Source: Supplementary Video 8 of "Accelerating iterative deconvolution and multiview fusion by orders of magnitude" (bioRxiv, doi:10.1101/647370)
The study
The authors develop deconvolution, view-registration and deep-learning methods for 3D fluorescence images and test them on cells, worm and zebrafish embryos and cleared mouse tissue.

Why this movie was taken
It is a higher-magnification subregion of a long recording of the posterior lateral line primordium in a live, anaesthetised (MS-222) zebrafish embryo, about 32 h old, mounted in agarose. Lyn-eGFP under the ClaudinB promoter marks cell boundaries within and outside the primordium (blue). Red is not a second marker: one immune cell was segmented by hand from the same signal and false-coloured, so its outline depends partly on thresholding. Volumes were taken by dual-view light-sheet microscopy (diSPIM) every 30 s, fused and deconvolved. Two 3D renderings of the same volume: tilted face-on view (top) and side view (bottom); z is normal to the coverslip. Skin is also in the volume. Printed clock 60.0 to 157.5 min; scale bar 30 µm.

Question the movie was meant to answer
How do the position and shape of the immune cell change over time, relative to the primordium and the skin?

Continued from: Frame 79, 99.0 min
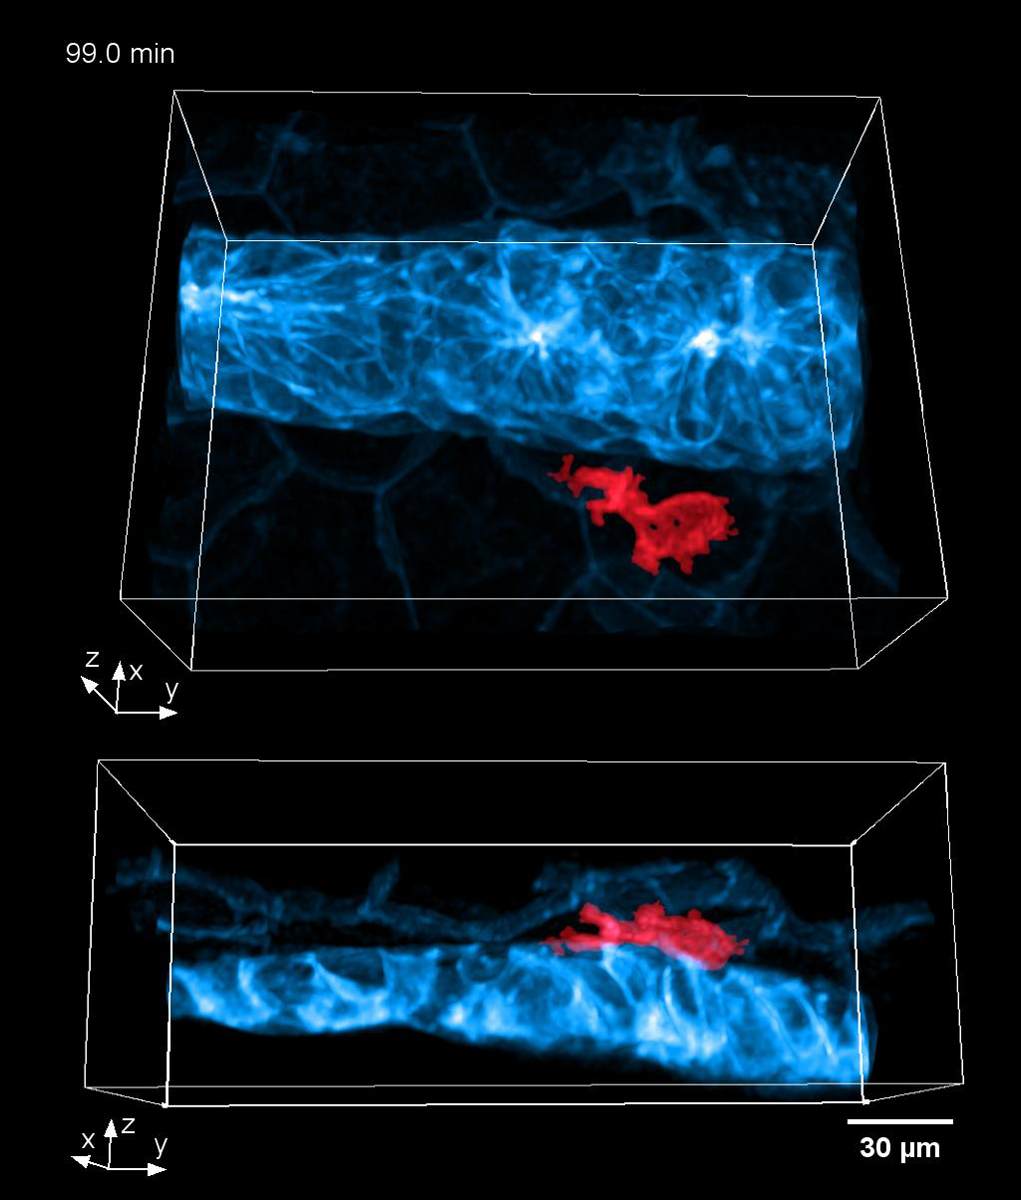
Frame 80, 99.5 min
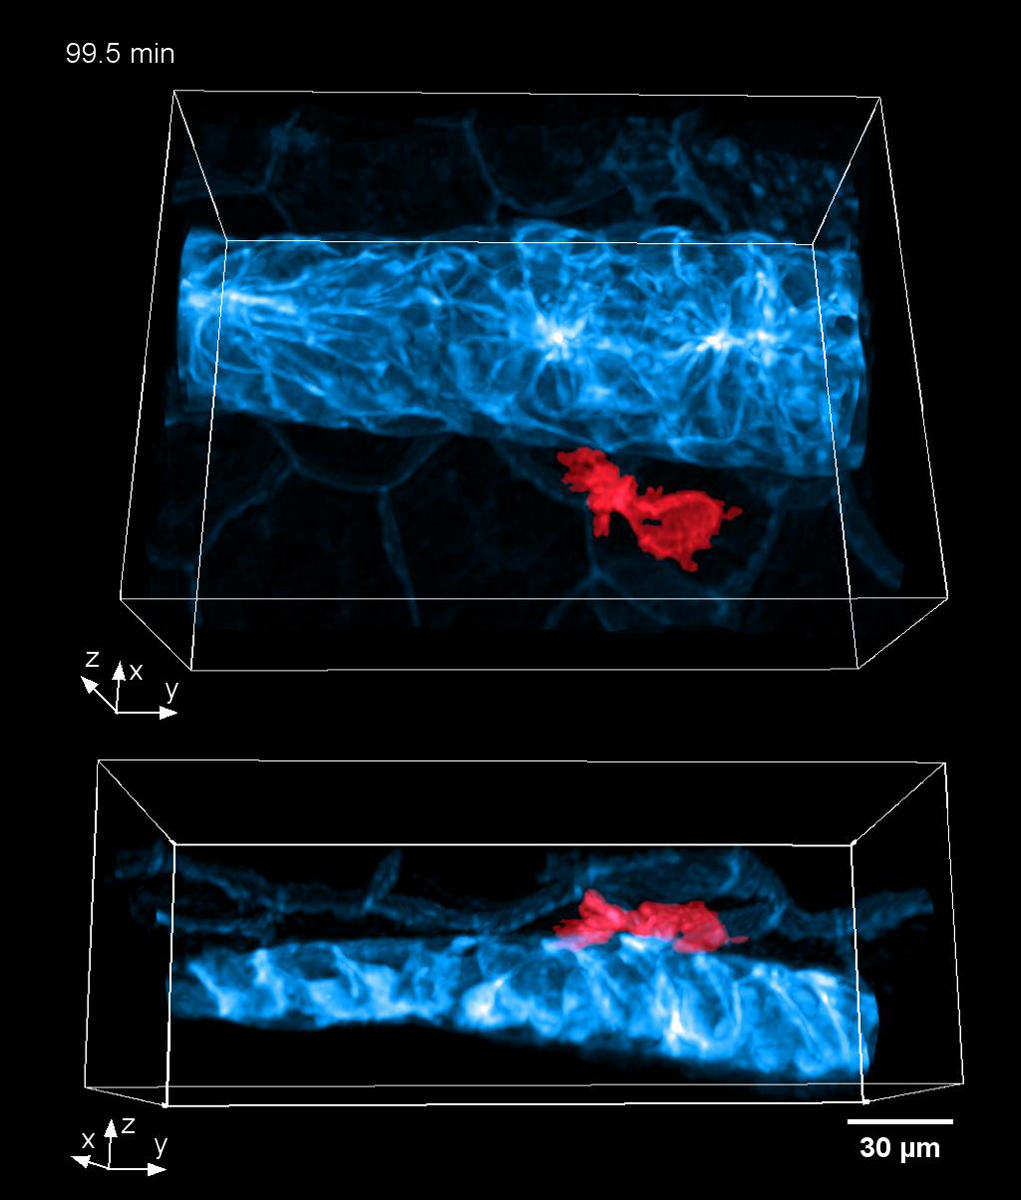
The immune cell redistributes its rear extension without relocating much. The thin tip of the arm draws back by about 2 to 3 µm, while the knob behind it thickens into a blunt lobe against the primordium's flank. The spread-out body becomes more compact beyond a narrow neck, and small spurs appear at the neck and front edge. The arm's farthest reach was therefore a short-lived probe, and the front has not retreated further. In side view the lobe still spans the space between skin and primordium, with one branch rising toward the skin.

Both rosette foci advance 4 to 6 µm with spacing nearly unchanged, arguing against continuing compression. The skin jumps with them, about 1 µm forward and 2 µm upward, so the whole sample moved and the immune cell's small rise is mostly not its own. At the earlier pace the remaining advance would take about two minutes, so an unrecorded pause, probably with repositioning of the sample, is likelier than a sudden sprint.

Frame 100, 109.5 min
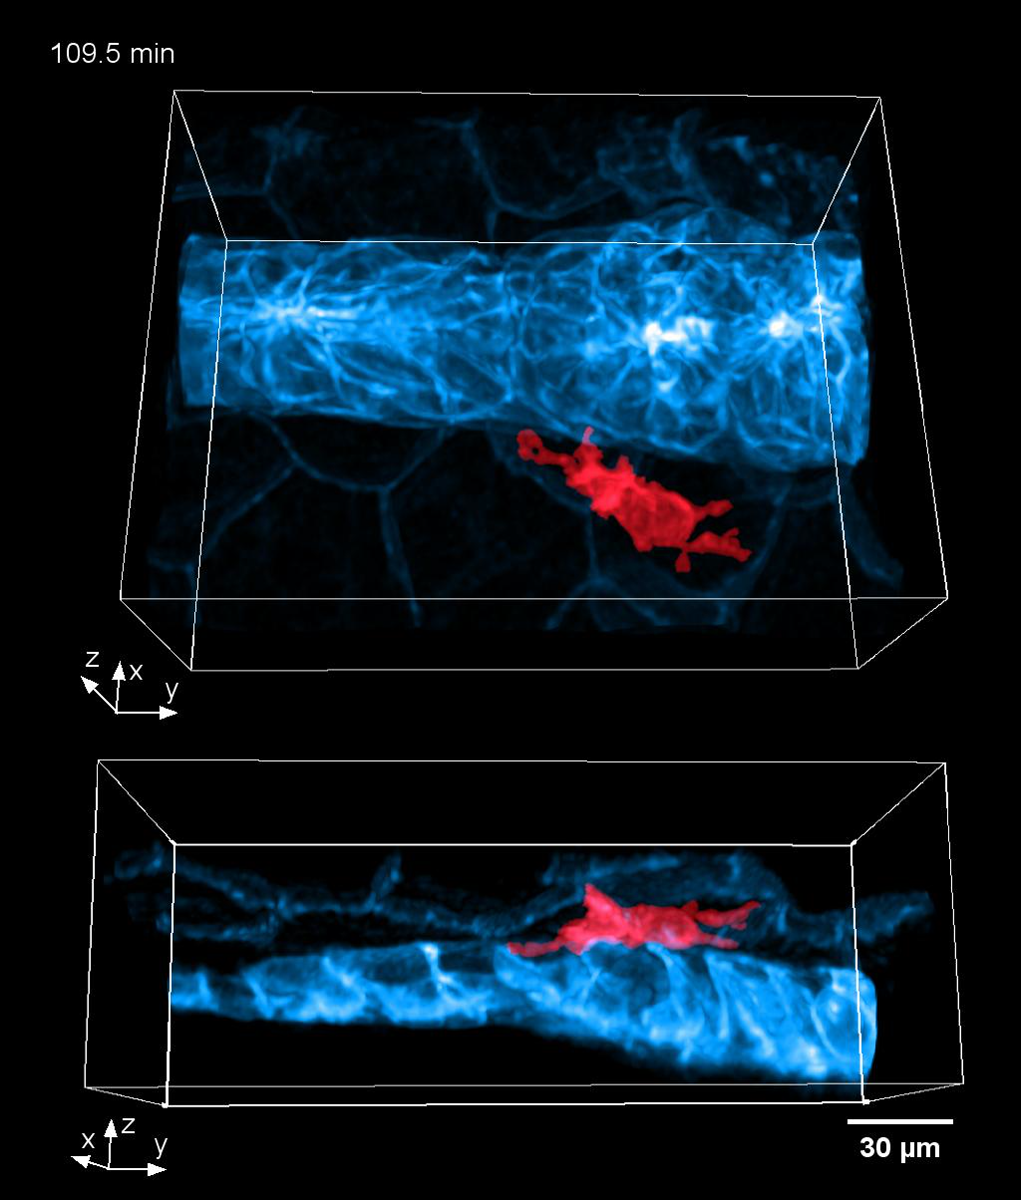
The primordium is becoming regionally distinct along its length. The rosette beside the immune cell advances about 27 µm (2.7 µm/min), while the rear focus advances nearer 20 µm, so the tissue between them stretches. By 106 min, a shallow neck separates a thinner rear column from the thicker body. This could be the rear rosette slowing before deposition, which in other work accompanies changing traction and chemokine response, but separation is not visible.

From 104.5 min, a second membrane concentration brightens ahead of the middle rosette focus, and the gap then narrows. Apical remodelling is likely, though the crowded foci ahead make rosette identities uncertain.

The immune cell becomes bipolar without relocating. Its narrow waist fills out, two front prongs persist from 104.5 min, and its rear arm extends, shortens by 108 min and re-extends low along the primordium's upper surface, near the neck. A spur also reaches over the flank from 108 min. Opposed, recurrent protrusions fit local surveillance better than directed crawling.

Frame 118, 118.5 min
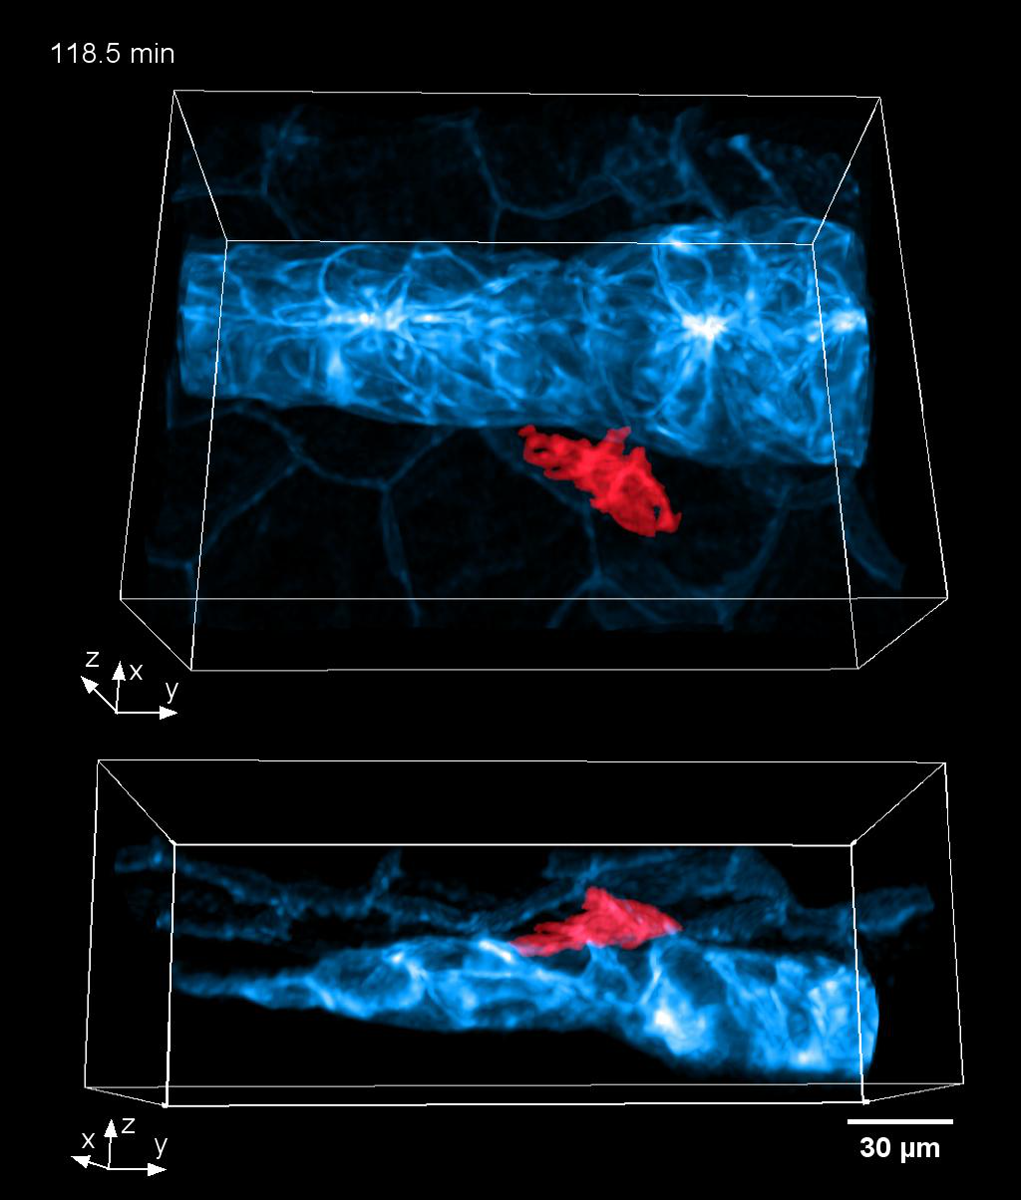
The immune cell loses its bipolar shape and shortens toward its rear. Its two front prongs persist until 112.5 min, then withdraw; one brief knobbed probe remains at 115.5 min, and by 118.5 min the front edge lies about 20 µm farther back by the printed bar. The rear tip hardly moves, but the arm behind the body broadens into a ridged lobe low along the primordium's upper surface, while the body's peak stays near the skin. Front retraction and rear filling shift the cell's centre rearward by about 8 µm, a second clear step of relocation beyond mere probing, though directed crawling is unproven.

The middle rosette slows, to about 1 µm/min at the centre of its elongated membrane concentration and about 1.5 µm/min at its rear edge, while that concentration compacts into one radial focus. This is consistent with apical consolidation, which may itself offset some of the focus's forward motion. The rear rosette advances about 21 µm, narrowing their spacing by roughly 8 to 12 µm. This weakens my suggestion that the rear rosette was slowing for deposition. Since the spacing closes by at least as much as it had opened, recoil of stretched tissue may contribute, but cell rearrangement or shifting apical centres is probably also involved. Thinner trailing tissue now enters behind it.

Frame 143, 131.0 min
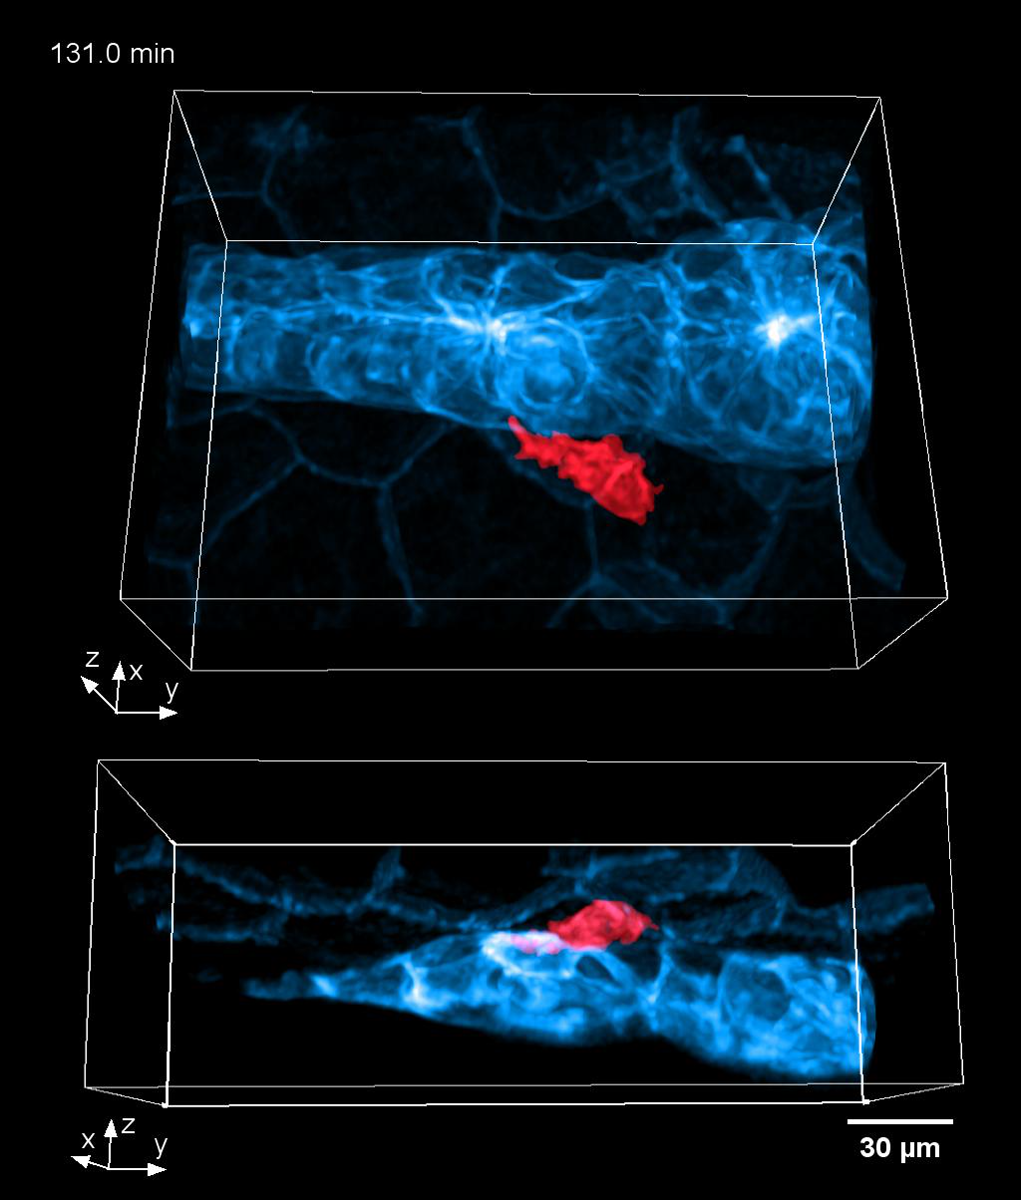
The trailing rosette keeps closing on the one ahead: its focus advances about 31 µm by the printed bar (2.5 µm/min) against roughly 20 µm (1.6 µm/min). Their spacing has now shrunk by some 20 µm since 109.5 min, far more than it had stretched before, so cell rearrangement or shifting apical centres probably contributes. The trailing focus changes from a midline streak to a radial star, consistent with apical consolidation. A large rounded cell outline appears beside it from about 121 min, possibly mitotic rounding, though no furrow is visible.

The immune cell remains beside the passing flank, probing it with short protrusions. Several knobs overlie the flank at 125 min, most withdraw by 129 min, and one slender rear prong remains at 131 min. Its front end retreats only about 5 µm and its centre moves rearward by about 4 µm, so the earlier relocation slows. From 127 min its low rear part overlaps the bulging upper surface of the trailing rosette in side view, while its body flattens slightly below the skin; contact is possible but unproven.

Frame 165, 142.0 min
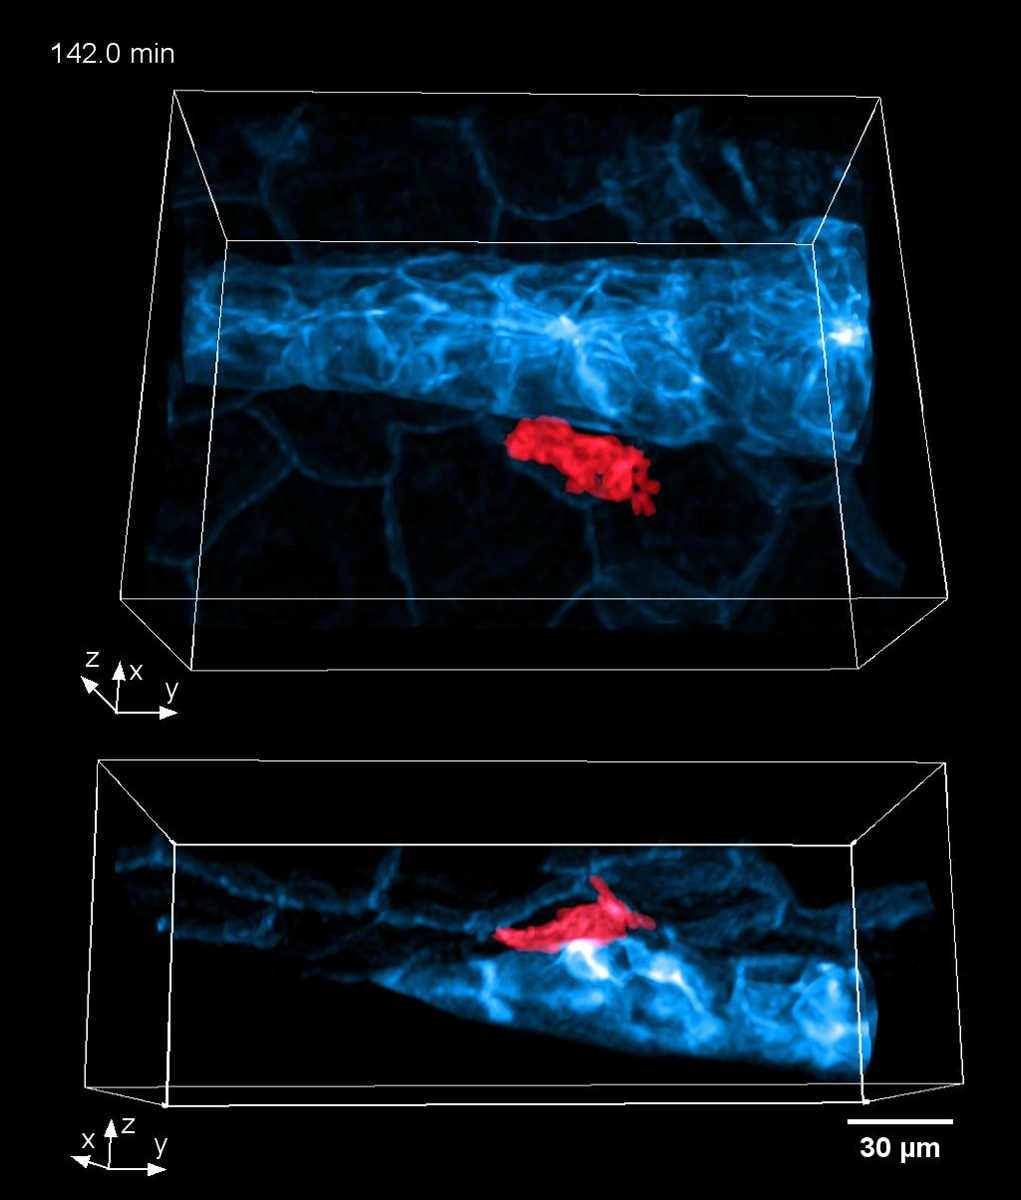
The two rosettes now travel as one unit, each focus advancing about 20 µm (1.8 µm/min) with their spacing almost unchanged. The convergence seen up to 131 min has therefore paused, and the trailing rosette shows no lag that would signal deposition. Its radial star softens as surrounding membranes are rearranged. The rounded outline beside it can be followed to about 136.5 min and then loses definition without a clear furrow, so division remains unproven.

The immune cell stays put while remodelling in depth. Its slender rear prong is replaced by a blunt lobe by about 133 min; a knob lifts there at 134.5 min, then settles into a low, rearward arm. A second branch rises toward the skin from 134.5 min and persists, narrowing to a spike by 142 min. The front becomes ragged and perforated, perhaps partly from thresholding.

As the high tissue of the trailing rosette passes beneath, side-view overlap with the immune cell shrinks. The cell's failure to follow argues against firm attachment to the primordium; anchoring to skin or matrix is possible.

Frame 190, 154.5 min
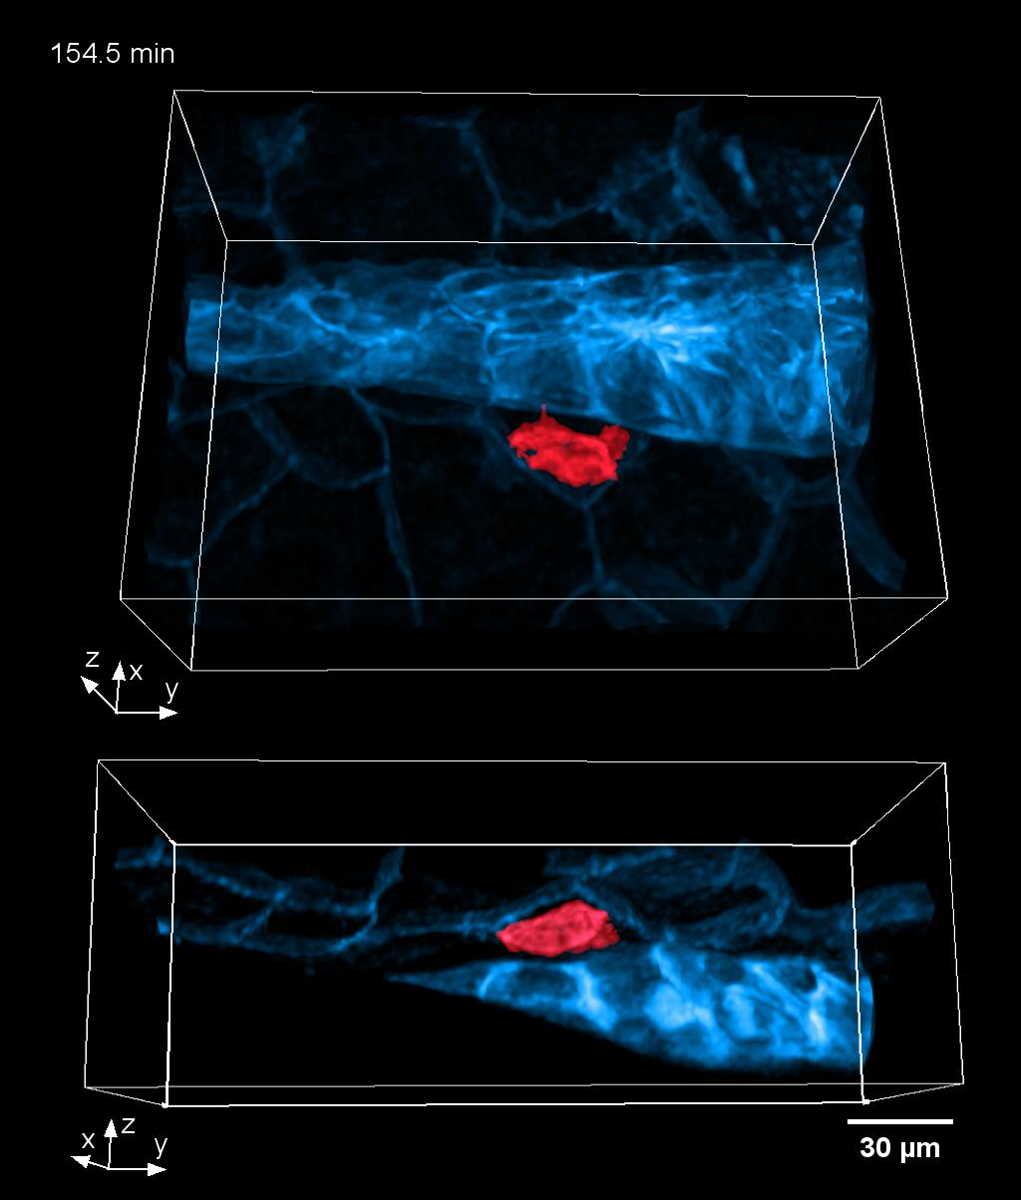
The immune cell pulls in its front and becomes compact while the primordium keeps moving. A forward piece joined by a neck too thin to survive segmentation looks separate at 144 to 146 min and is gone by 148 min. The cell shortens from about 43 µm to 30 µm by 149 min and measures about 34 µm at the end of the interval, all by the printed bar. Its skin-directed spike disappears and its rear end stays almost fixed, so this is front retraction rather than travel. It also becomes thicker and more ovoid beneath the arched skin, and its side-view overlap with the primordium gives way to a narrow gap. Relief from crowding or cortical contraction could explain the rounding. Short prongs toward the flank return from about 150 min, so probing resumes.

The trailing rosette advances about 22 µm (1.8 µm/min) while the forward focus leaves the volume. A membrane concentration brightens ahead of it at 148 to 150.5 min, then gives way to midline streaks and a broad fan by 154.5 min. Apical contacts are probably rearranging; neuromast deposition is still not visible.

